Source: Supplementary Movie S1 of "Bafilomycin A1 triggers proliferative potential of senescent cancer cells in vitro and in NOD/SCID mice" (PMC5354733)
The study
The authors give HCT116 human colon cancer cells repeated pulses of doxorubicin, a DNA-damaging drug, to induce senescence (growth arrest with enlarged, flattened cells). They then follow the cells in drug-free medium and, in other experiments, test what a brief block of autophagy does.

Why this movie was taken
It follows individual treated cells after the drug is gone. Cells had three cycles of 100 nM doxorubicin (24 h drug, then 3 days drug-free medium), then stayed in drug-free medium; recording began on day 17 of the protocol. The autophagy inhibitor is not part of the protocol named for this movie. Single greyscale panel, transmitted light (DIC Nomarski, 10× objective), no fluorescent marker, in an environmental chamber. One picture every 10 min, stated to last 60 h; the file has 418 frames, which at 10 min would be nearer 70 h, so exact timing is unsure. No clock or scale bar is visible in the first and last frames.

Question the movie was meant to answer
How do individual doxorubicin-treated cells behave over the days after drug removal, in shape, movement, division and survival?

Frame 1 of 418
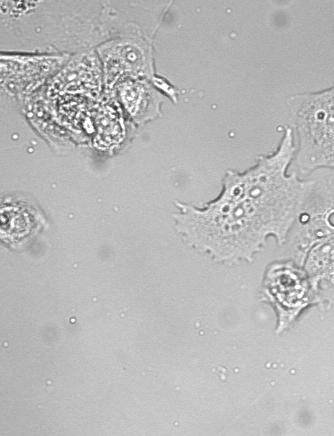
These are HCT116 colon cancer cells, which normally divide about once a day and grow as compact epithelial islands. Doxorubicin traps topoisomerase II on DNA and causes double-strand breaks. HCT116 cells generally carry functional p53, so such damage is known to induce p21 and stop the cycle, while growth signalling can keep enlarging the cell. Some cells also replicate their DNA without dividing and become polyploid. The movie asks whether individual survivors stay arrested, die or divide again once the drug is gone.

At the start the survivors are sparse and very unequal, with bare substrate between them, consistent with earlier loss or arrest though not proof of either. The clearest senescent-looking cell is the isolated one, spread into a broad, thin sheet with a ragged margin and concave edges pulled between adhesion points. Round bodies crowd its centre; some are probably vacuoles and others nucleoli, which unlabelled optics cannot settle. The cluster beside it holds thicker, densely granular cells, perhaps loaded with lysosomes and autophagic material, overlapping or abutting flatter neighbours. A small, bright spindle-shaped cell or fragment lies at the cluster's edge, its origin unknown. No cell is clearly in mitosis, but one frame cannot establish permanent arrest, and ploidy is not measured.

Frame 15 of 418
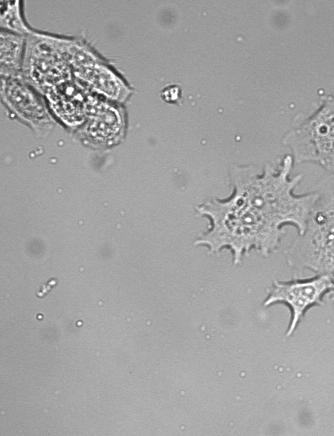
Over roughly two hours, the attached cells contract rather than divide. The isolated flat cell draws in its sheet while some adhesion points hold, so its smooth lobes become spikes separated by concave arcs. Actomyosin tension pulling against the remaining focal adhesions would produce this shape. The cluster also compacts: its broad lamella facing open substrate withdraws to a taut edge with fine retraction fibres, and cell borders sharpen as the bodies probably thicken. Because separate cells contract together, a shared cause such as settling into the chamber is as plausible as a senescence-driven change.

Attachment is failing for some bodies. The rounded cell at the far side is gone almost at once, probably floating off. The granular mass in the lower cell disappears soon after, leaving a thin, multi-armed cell; it may have been a dying cell lying on top, though rapid flattening is possible. The small spindle stays tethered to the cluster, then separates and rounds up, more like a fragment or dying cell than a healthy daughter.

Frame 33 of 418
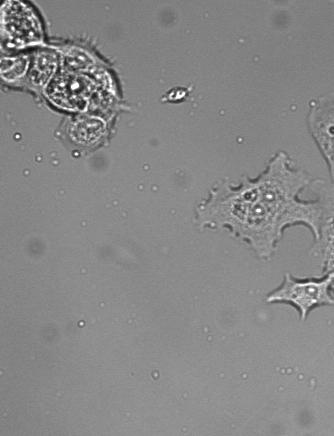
The isolated flat cell has reversed its contraction. Within about half an hour it pushes lamella out between its spikes, and the margin becomes a broad sheet with fine, shifting scallops. This is probably Rac/Arp2/3-driven actin growth regaining the upper hand over actomyosin pull, so the earlier shrinkage was reversible and not the start of death. Its cluster of round inclusions stays central. The neighbouring multi-armed cell reels in its long trailing arm.

The cluster keeps compacting and rearranging. A dense granular cell bulges from its lower side, then tucks back among its neighbours, while over roughly the last 40 minutes a second thick, granular cell bulges into view at the upper end. The flatter cell on the lower flank is gone from one picture to the next, and a similar rounded one appears far below for a single picture about 80 minutes later. Such a jump suits a drifting, detached cell better than crawling, though identity is unproven. A large, heavily blebbed mass also crosses the field in one picture, probably dead cells shed elsewhere, so death continues in this culture although no attached cell here visibly dies.

The small spindle body stays anchored and repeatedly extends new points, so I would now favour a living small cell or motile fragment over a dying one. No division is visible.

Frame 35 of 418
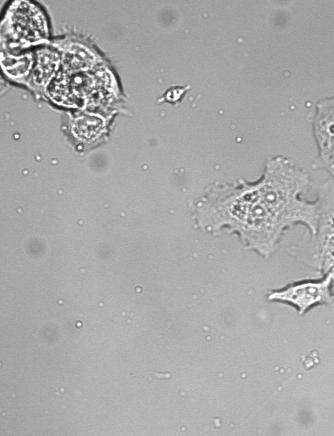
The two flat cells show opposite sides of the same adhesion balance within about twenty minutes. The isolated cell keeps spreading: its pointed upper lobe becomes blunt and broad, and thin lamella fills several scallops along the free margin, while the deeper concave arcs persist where tension still runs between anchors. Continued actin-driven protrusion supports the view that this cell is recovering from its contraction.

Its multi-armed neighbour loses its upper spike between one picture and the next, and that edge becomes a single taut arc. The likely cause is release of the adhesion at the spike's tip, letting actomyosin tension pull the arm in.

In the cluster, the lowest cell keeps a thin skirt of lamella around its grainy centre; the skirt's edge shifts without clear net advance, and the other cells stay packed. The small spindle body again points both ends, consistent with living motility. No cell rounds up for mitosis or visibly dies.

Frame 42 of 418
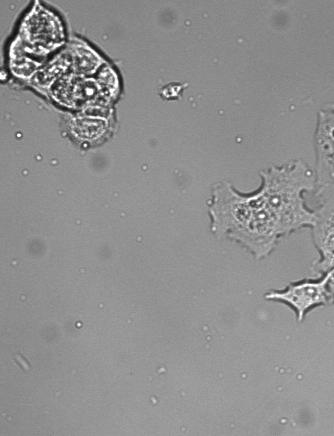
The cluster's cells keep pulling together, now led by its upper end. The dense, granular top cell and the one below it shift steadily inward, the top cell tapering to a point as if still held by a trailing attachment. The outer margin loses much of its fibre fringe and tightens, while borders inside sharpen. Cadherin junctions coupled to actomyosin could produce this compaction, although crawling by the upper cells would also fit. The lowest cell keeps its thin skirt.

The large flat cell's recovery is not steady. Its outer lobe creeps back toward the central inclusions, and over the later half of this hour or so the upper concavity deepens and the broad upper lobe turns serrated. Retraction between persisting anchors is again outpacing protrusion there, suggesting cycling rather than one-way spreading. I called this cell isolated, but its inner side now abuts or overlaps flat neighbours.

The multi-armed cell lengthens its lower spike, and the small spindle body rounds up, then extends points again without travelling. No division or death is visible.

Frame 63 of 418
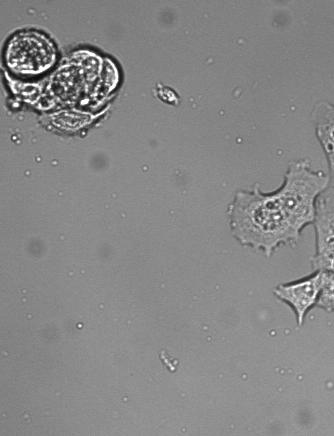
The cluster's top cell loses its last hold on the substrate and rounds up. Its tapered tip stays anchored for nearly two hours, then lets go within about half an hour, and cortical actomyosin tension pulls the cell into a sphere resting against its neighbours. This supports my reading of the taper as a trailing attachment. The sphere is granular with a smooth margin, showing neither blebs nor a visible metaphase plate or furrow, so simple de-adhesion fits best; mitotic rounding and early death remain possible.

The adjoining cells put out a fibre-fringed point at their upper edge, then withdraw it late as the mass pulls into a dome. The lowest cell flattens against the dome's base, its central body, probably the nucleus, narrowing into a lens.

The large flat cell draws its outer margin toward its flat neighbours while new scallops form and merge, consistent with slow net movement plus adhesion turnover. The multi-armed cell retracts its outer arm, then partly re-extends it. No cell has divided.

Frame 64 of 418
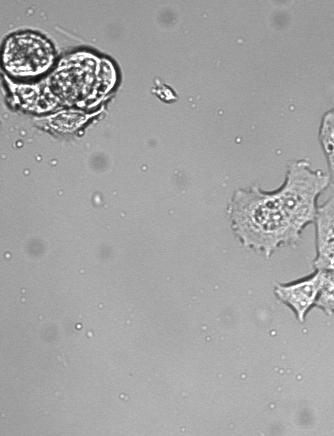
The rounded top cell stays spherical and granular in the ten minutes or so since the last frame, with a smooth margin and no furrow or blebs. It rolls or shifts slightly outward but keeps contact with the cluster, so cell-cell adhesion probably still holds it. One more picture cannot separate de-adhesion from a long mitotic rounding or early death.

Elsewhere, thin edges pull in. The flat cell at the upper end of the neighbouring group withdraws its broad tip to a sharper, rounded margin, the multi-armed cell's lower spike shortens and thickens, and the lowest cluster cell draws in one tapered end. The large flat cell barely changes, so its anchors are holding. Local actomyosin retraction would explain these edges, but loose particles shift and a small detached fragment vanishes at the same step, so a brief disturbance of the medium could have contributed. The small spindle body puts out a new point, still consistent with living motility.

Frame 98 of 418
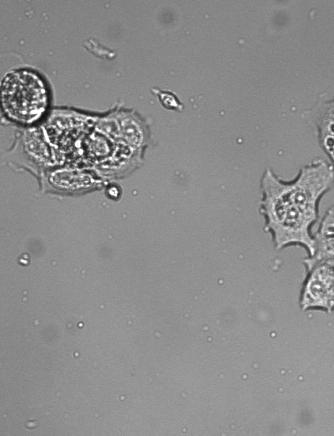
The cluster reverses its compaction and spreads again. Over roughly five to six hours, thin lamella emerges around the dome, which flattens mainly in the second half, exposing a granular centre and paler compartments, probably nuclei or separate cells. Actin-driven protrusion and new adhesions are probably overcoming contractile tension. The upper edge stays taut, so pulling continues there as the whole group moves toward its lower flank, suggesting collective crawling.

The rounded top cell remains spherical and moves with the group, without a furrow or obvious blebs. Its persistence makes ordinary mitotic rounding less likely than lasting de-adhesion, though prolonged mitotic arrest or slow death remains possible.

The large flat cell draws its outer margin inward into concave arcs between spikes while its inclusions shift toward its neighbours, supporting net movement. The multi-armed cell also retracts its outer arm and compacts against them. The small spindle still changes shape. A small round body settles nearby and meets the advancing cluster; it need not be a daughter. No division is visible.

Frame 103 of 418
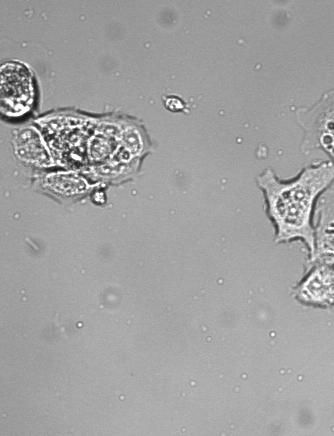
The rounded top cell is parting from the cluster instead of travelling with it. Over about 50 minutes it shifts outward in small steps, until only a corner of the cluster, drawn to a point, still touches it. A remaining cell-cell junction probably bears that pull. The cell stays coarsely granular, without furrow or clear blebs, so weakly attached survival, prolonged mitotic arrest and slow death all remain possible.

The cluster's spreading has stalled. Its outer skirt recedes beside the sphere, its upper edge stays taut, and the cleft above the lowest cell sharpens. The small round body briefly loses contact with the cluster, then touches it again, which suits a loosely held body.

Among the flat cells, the large one's outer serrations merge into a smoother concave arc between anchors, while its upper neighbour pushes out a broad, thin lamella, so protrusion and contraction are being set cell by cell. The spindle retracts its long point and becomes compact. No division is visible.

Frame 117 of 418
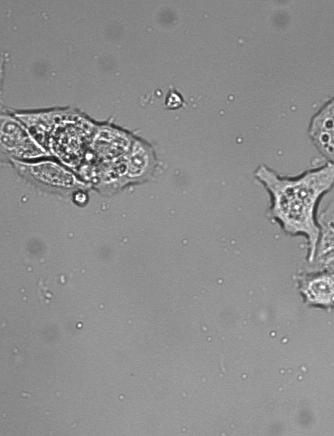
The rounded cell is alive and regaining its grip on the substrate. Within about 20 minutes it sends out a thin process on the side away from the cluster. Over the next hour or so it lengthens along that line, grows a pointed end with faint lamella along its flank, then leaves the field undivided. Polarized protrusion makes slow death or prolonged mitotic arrest much less likely and favours reversible de-adhesion.

Its link to the cluster is drawn into a tether, and the cluster stretches after it: the nearest cell changes from rounded to elongated, the upper edge straightens, and the cleft above the lowest cell lengthens. A surviving junction pulled by the departing cell could explain this, although the cluster's cells may also be crawling that way. The small round body moves along with the lowest cell.

The large flat cell pulls in its lower outer corner while keeping its upper arm anchored. Its upper neighbour withdraws its lamella late, within about 20 minutes, so that spreading was transient. No division is visible.

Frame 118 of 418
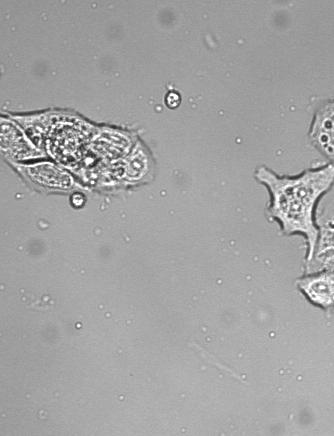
The cluster keeps stretching rather than moving as one body. In about ten minutes, its leading cell and the lowest cell slide toward the side where the rounded cell left, while the granular middle follows only about half as far as the leading cell and the far end stays in place. The lowest cell's skirt pulls into a straight, taut margin on its leading side. Traction from the front cells would explain this graded movement, as would pull through a junction with the departed cell; with that cell out of view, the two can't be separated. At the far end, the cell's border narrows to a point, consistent with tension between neighbours.

The small spindle body withdraws its corners and becomes nearly round. It has rounded and re-extended before, so this is not yet evidence of death or mitosis. The lowest flat cell sharpens its outer corner as its margin tightens, while the large flat cell's anchors hold. No division is visible.

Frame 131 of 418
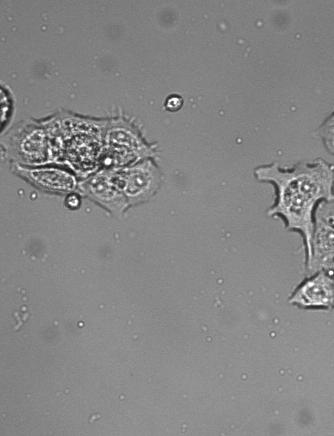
The stretched cluster loses its tension and gathers back over about two hours. The leading cell slides inward first, then, within the last 20 minutes or so, the taut upper edge parts from a thick, rounded cell that has re-entered beside it. The freed end quickly becomes blunt with a thin skirt, as expected when a tether or junction releases. That supports a mechanical link having stretched the cluster. If this is the cell that left, which is likely but unproven, its re-spreading did not last.

The opposite end holds and spreads: its upper corner keeps renewing a fringe of fine fibres, and lamella reaches out below. As it thins, two pale round compartments with dense spots, probably nuclei with nucleoli, become distinct there; they may belong to one binucleate cell or two neighbours.

The small spindle briefly points again, so its rounding was reversible. The large flat cell's anchors hold while its upper neighbour retracts almost out of view. No division or death is visible.

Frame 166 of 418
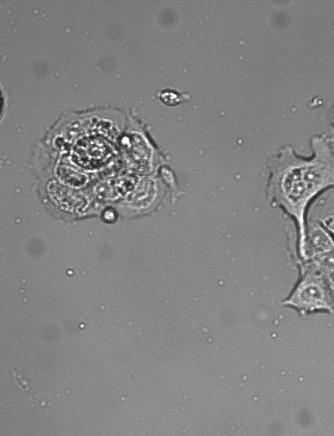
The cluster relaxes from a stretched group into a rounded island over about six hours. Its cells extend a nearly continuous lamella around the margin, and the cleft above the lowest cell narrows, then closes in the second half. Loss of the outward pull, renewed actin protrusion and re-formed cell contacts would explain this. One corner briefly reaches toward the thick cell at the field edge, then withdraws.

The granular centre resolves into a round, sharply bordered body with vacuole-like spheres beside it. It could be a cell rounded on top, a cell engulfed by a neighbour, or a large nucleus.

A small spiky body emerges from the far flank. It starts as a thin process about an hour in, spreads on a stalk over the next hour or so, then alternates between a compact spindle and a spread, pointed shape. A small ring with a central spot inside it could be a nucleus with a nucleolus, which favours a small cell crawling out from among the giants over a bud or a bare fragment. No mitotic rounding or furrow precedes it, so the movie does not show how it arose.

The large flat cell releases its outer arm midway, gathers its inclusions and keeps a long tail, so its anchors finally turn over.

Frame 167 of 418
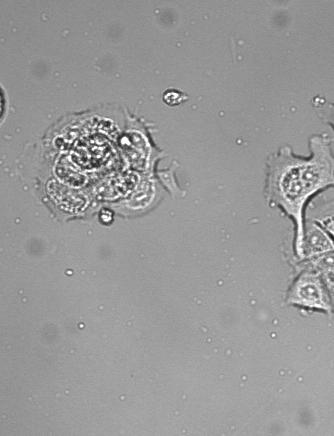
The small body on the cluster's far flank spreads onto the substrate in about ten minutes. It was a compact spindle folded against the cluster; now it is a thin sheet with several pointed corners and concave edges, still joined to the cluster by a fine strand. Actin-driven protrusion with new adhesions, then contraction between them, would give this shape. That makes a passive bud or debris less likely and favours a small living cell or a motile cytoplasmic fragment. A bright spot inside it is too little to call a nucleus, and nothing shows it arose by division.

On the opposite flank the cluster extends a faint, ragged lamella, while its granular centre barely changes, so the island is still flattening at its rim. The lowest flat cell loses its outer spike; its lower edge straightens and a thin skirt forms on its outer side, consistent with that adhesion releasing. The large flat cell keeps its tail and central inclusions. No division or death is visible.

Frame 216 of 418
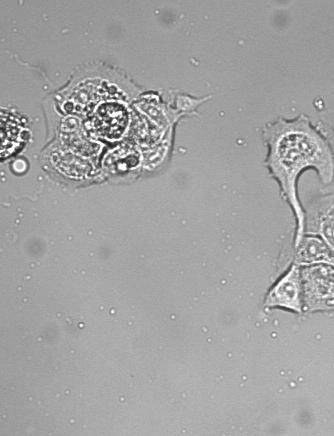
The cluster keeps crawling toward the small spindle over roughly eight hours, with a broad lamella along its advancing edge. The spindle meets that edge, rounds up against it, and by the end sits as a low cap over the cluster's upper corner. The granular body at the cluster's centre becomes a sharp sphere about halfway through, edged by a dark crescent that later opens into a branched cleft between cells. This favours a separate cell over a large nucleus. It may be rounded up among its neighbours, or enclosed by one of them, as in entosis; the optics cannot decide.

The small round body below moves in against the cluster and lodges as a bright bead at the foot of that cleft. A dark sphere forms beside it from granules already inside the neighbouring cell, and the two then stay visible side by side, so the sphere is a large vacuole or inclusion and not the swallowed body. The spiky body cuts its strand, crawls along the flank and rejoins the cluster higher up, supporting independent motility.

The thick cell returns at the field edge, coarsely granular. Late knobs on its margin could be blebs, though death is unproven. A clump of bright, blebbed bodies crosses in one picture, probably dead cells from elsewhere. The large flat cell fans forward while its tail stays anchored, a polarized shape with slow rear release. No division is visible.

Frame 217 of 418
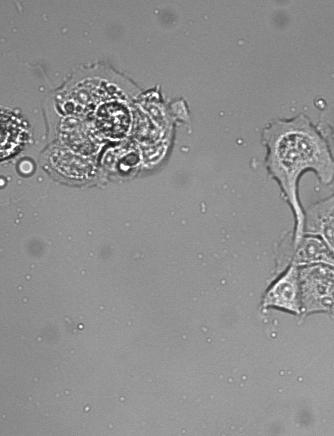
The spiky motile body on the cluster's advancing edge pulls itself in within about ten minutes. Its two long points collapse into a compact, four-cornered sheet with one thin trailing process, still beside the cluster. Release of the tip adhesions under actomyosin tension would explain the speed, and similar extend-and-retract cycles earlier argue against injury. The former spindle, now a cap on the adjoining corner, is drawn up into a new sharp point, so tension between remaining anchors is shifting there too.

Inside the cluster, the branched cleft becomes one smooth curved gap beneath the central sphere, suggesting that neighbouring borders are still rearranging. The sphere stays round and coarsely granular. The dark sphere below gains a clearer rim, as a vacuole would, and the bright round body still sits against its edge as a separate object.

The most prominent knob on the thick cell's margin is no longer distinct. A retracting bleb could do this, so death remains unproven. The large flat cell keeps its anchored tail. No division is visible.

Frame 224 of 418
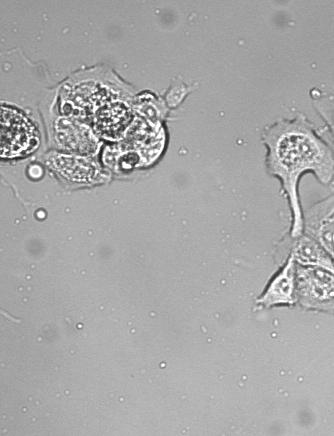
The cluster's advancing flank stops spreading and pulls into a dome. Over roughly 70 minutes its edge becomes thick, smooth and convex, mostly in the second half, and the small cell capping the upper corner loses its point and rounds. Loss of tip adhesions while cortical actomyosin contracts would produce this. The central sphere loses its crisp outline but stays coarsely granular; it may be flattening against its neighbours, so the full enclosure expected in entosis is no better supported. The cleft below it branches again, and the dark sphere persists without clear shrinkage.

The spiky motile body extends, compacts, then stretches away from the cluster, leaving fine fibres at its base, another cycle of protrusion and retraction. A pale oval with a bright spot inside it is probably a nucleus with a nucleolus, so it now reads as a small whole cell.

The thick cell moves further into view with a smooth margin and no lasting knobs, which weakens the blebbing interpretation. Faint edges beyond it suggest a broad thin lamella. The large flat cell's tail ends more bluntly, perhaps beginning rear release, while the lowest outer flat cell narrows behind an anchored spike. No division is visible.

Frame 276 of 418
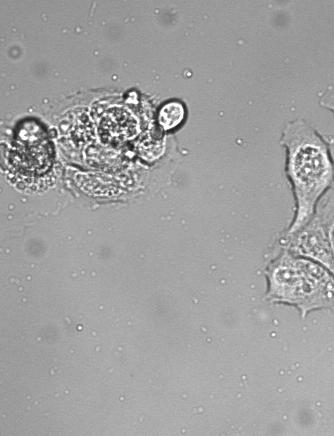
The small motile cell at the cluster's upper flank probably divides, the first strong sign that part of this population is cycling. It draws in its points about three hours in and becomes a smooth, bright sphere for about half an hour. In the next picture two similar bright halves touch where the sphere was. Mitotic rounding and cytokinesis fit this speed and symmetry best; chromosomes are not resolved, and the pair does not re-spread here. It settles on the cluster's corner and blends into one compact bright body, so late failure or death of the daughters is not excluded.

The dome below breaks up. A larger, sharply bordered cell rounds out of its lower end within about three hours and shifts up the flank without splitting, still touching. Thin lamella replaces the dome. The central sphere blurs, then regains a crisp outline with a pale rim; it is enclosed or resting on top, and entosis stays unproven. The old bright round body slips out to the lower margin for some hours, then back, so it had not been engulfed.

The thick cell becomes a large sphere, then late on appears smaller, with a bright bulge and frothy vesicles at its base. Blebbing death is plausible, though overlap is possible; blebbed, probably dead cells drift through. The large flat cell's tail shortens and broadens as its body moves toward its neighbours, while the lowest flat cells spread and their shared border becomes indistinct.

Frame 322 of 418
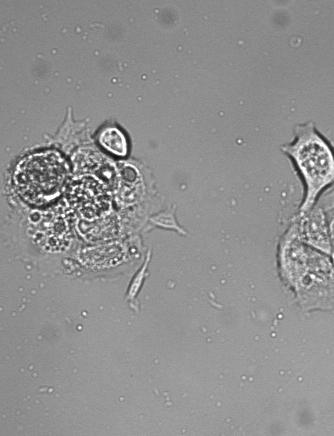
The thick cell beside the cluster is alive, so my blebbing-death reading now looks weak. Within about an hour its frothy body becomes a broad sheet packed with vesicles, their edges beading its margin. About four hours later the same sheet draws together within about half an hour into a large, smooth, granular sphere against the cluster, and stays that way. Loss of adhesion under cortical tension would explain the rounding. The vesicles may be swollen lysosomes, autophagic vacuoles or blebs over its surface.

The cluster keeps crawling toward its lower flank. Its taut upper edge, drawn into a long spike, lets go, and clefts around the lowest cell open, then close. Two small bodies emerge on the far flank. They crawl, and one rounds into a bright body for about half an hour and re-extends as a single cell, so rounding alone is not division. A ring with a spot inside, seen when one spreads, is probably a nucleus, which favours small cells over cytoplasmic fragments. Late on, another small cell spreads out from the upper edge, near where the divided pair had settled, and could be one of those daughters, though they can't be followed in between. No furrow shows how the flank cells arose.

The larger rounded cell stays attached, while the dark sphere nearby becomes sharply ringed, like a vacuole. The large flat cell draws its upper arm into points; the lowest cells replace spikes with convex lamella.

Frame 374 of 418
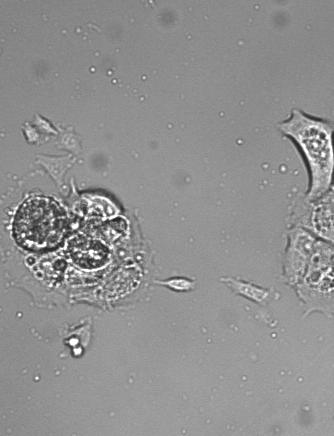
Small cells around the giant cluster divide, and this time the steps can be followed. Above the cluster there are two small cells. One becomes a bright sphere for about half an hour, splits into two similar halves, and both halves spread within another half hour. About two hours after that split its neighbour rounds and pinches through a clear dumbbell, leaving four spread cells where there were two. The furrow, the near-equal halves and the quick re-spreading make mitosis with cytokinesis the firm reading, although chromosomes are unresolved. Below the cluster, at least two more small cells crawl out from under the giants' edge early on; one later rounds and is now a bright pair, probably just divided. Cells on the far flank also round briefly but re-extend singly.

These bodies are therefore nucleated, viable cells, and my cytoplasmic-fragment reading can be dropped for them. Whether giant cells produced them or they were diploid survivors hidden in the cluster is not shown.

The giants do not divide. The large granular sphere persists, the central body regains a crisp rim, and the rounded cell at the upper corner flattens into a cap. A large granular body drifts past in one picture, so cells are still detaching. The large flat cell broadens its upper arm between anchors.

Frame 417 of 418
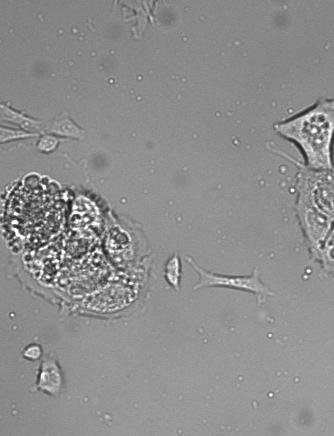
The small cells stay motile after dividing, but not every division succeeds. Beside the cluster the small spindle becomes a bright sphere for about 40 minutes, then cleaves into two similar halves that touch for about half an hour. The halves press back together, and about an hour later one cell re-spreads where they were. Furrow regression would explain this and would leave a binucleate, tetraploid cell, a fitting result if damaged or trapped chromatin blocked the final cut; one daughter lying over or taking up the other is not excluded.

The pair below the cluster also resolves unequally. One half spreads into a slim cell that crawls away, while the other stays a compact bright body on or inside the neighbouring cell and slowly fades, so it may be dying or engulfed. The four cells above all survive, elongate and crawl toward the field edge; one rounds partly, re-spreads, then rounds again at the end, perhaps entering mitosis.

The giants still do not divide. The large granular sphere gains a vesicle-beaded margin early, recovers a smooth outline for hours, then becomes frothy again within about the last half hour. That first reversal favours cycles of adhesion or blebbing over committed death, but the final outcome is open. The central body loses its rim midway and blends with its neighbours; entosis remains unproven.

The large flat cell broadens between anchors while its lower neighbour narrows, leaving a thin trailing process.

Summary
Doxorubicin damage typically arrests HCT116 cells through p53 and p21 while growth continues, producing large, flat, sometimes polyploid cells. The movie shows shape and behaviour, not these molecules. Times assume 10 min per frame. The giant cells stay motile throughout, probably through shifting balances between actin protrusion, actomyosin contraction and adhesion. The attached cells contract over the first 2 h. The large flat cell then re-spreads, while the cluster compacts into a dome with a rounded cell beside it by about 10 h, and re-spreads by 16 h. The rounded cell extends a process and leaves at about 19 h, and the cluster stretches after it, then recoils by 22 h. From about 23 h, small motile cells emerge around the cluster as it crawls. One of them probably divides at about 41 h. Further small cells divide at about 58, 60.5 and 62 h, and one cleaves near 67 h but ends as a single cell. By 69 h the small cells are spreading or crawling, while the giants remain undivided and one is covered in vesicles.

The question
The movie answers much of it. Shape and movement are clear: giants contract, round, re-spread and crawl slowly (frames 1, 63, 118 and 217), while small cells move freely. No giant visibly divides, so lasting arrest is plausible but unproven over less than three days. Small cells do divide: the furrow, near-equal halves and re-spreading are visible at frames 348–354 and 362–368, and the earlier split at frame 246 is probable. Division is not always clean: the pair at frame 374 gives one crawling cell and one compact body, and the halves at frame 405 merge again. Some roundings (frames 313 and 331) involve no division. Survival is mixed: several giants persist to the end, some bodies detach early, and blebbed, probably dead material drifts through from frame 31 onward. The frothy giant's fate is open. Overlap and exits from view break lineages, and there is no untreated control.

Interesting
First, dividing small cells emerge beside the giants (frames 143, 246, 322 and 374). The two cells above the cluster divide 17.5 and 20 h after the split at frame 246, near where that pair settled, so they may be its daughters one ordinary cell cycle later. Confidence in division is high, in that lineage moderate, and in origin low. Budding from polyploid cells is reported after irinotecan in MCF-7 cells, whose authors note that time-lapse cannot tell whether a small cell lies under, above or inside a giant [PMC9368617]. Labelled histone and membrane, clonal barcodes and single isolated giants would test this.

Second, one small cell cleaves and then becomes one body again (frames 403–413). Failed cytokinesis from residual chromosome damage could rebuild a tetraploid cell. Confidence is moderate because the halves might overlap. A histone and midbody reporter would decide.

Third, a giant alternates between vesicle-packed and smooth forms (frames 276–417), suggesting reversible blebbing or vacuole turnover rather than immediate death. Confidence is moderate. Lysosome, LC3, annexin V and caspase reporters, followed for longer, would distinguish these.

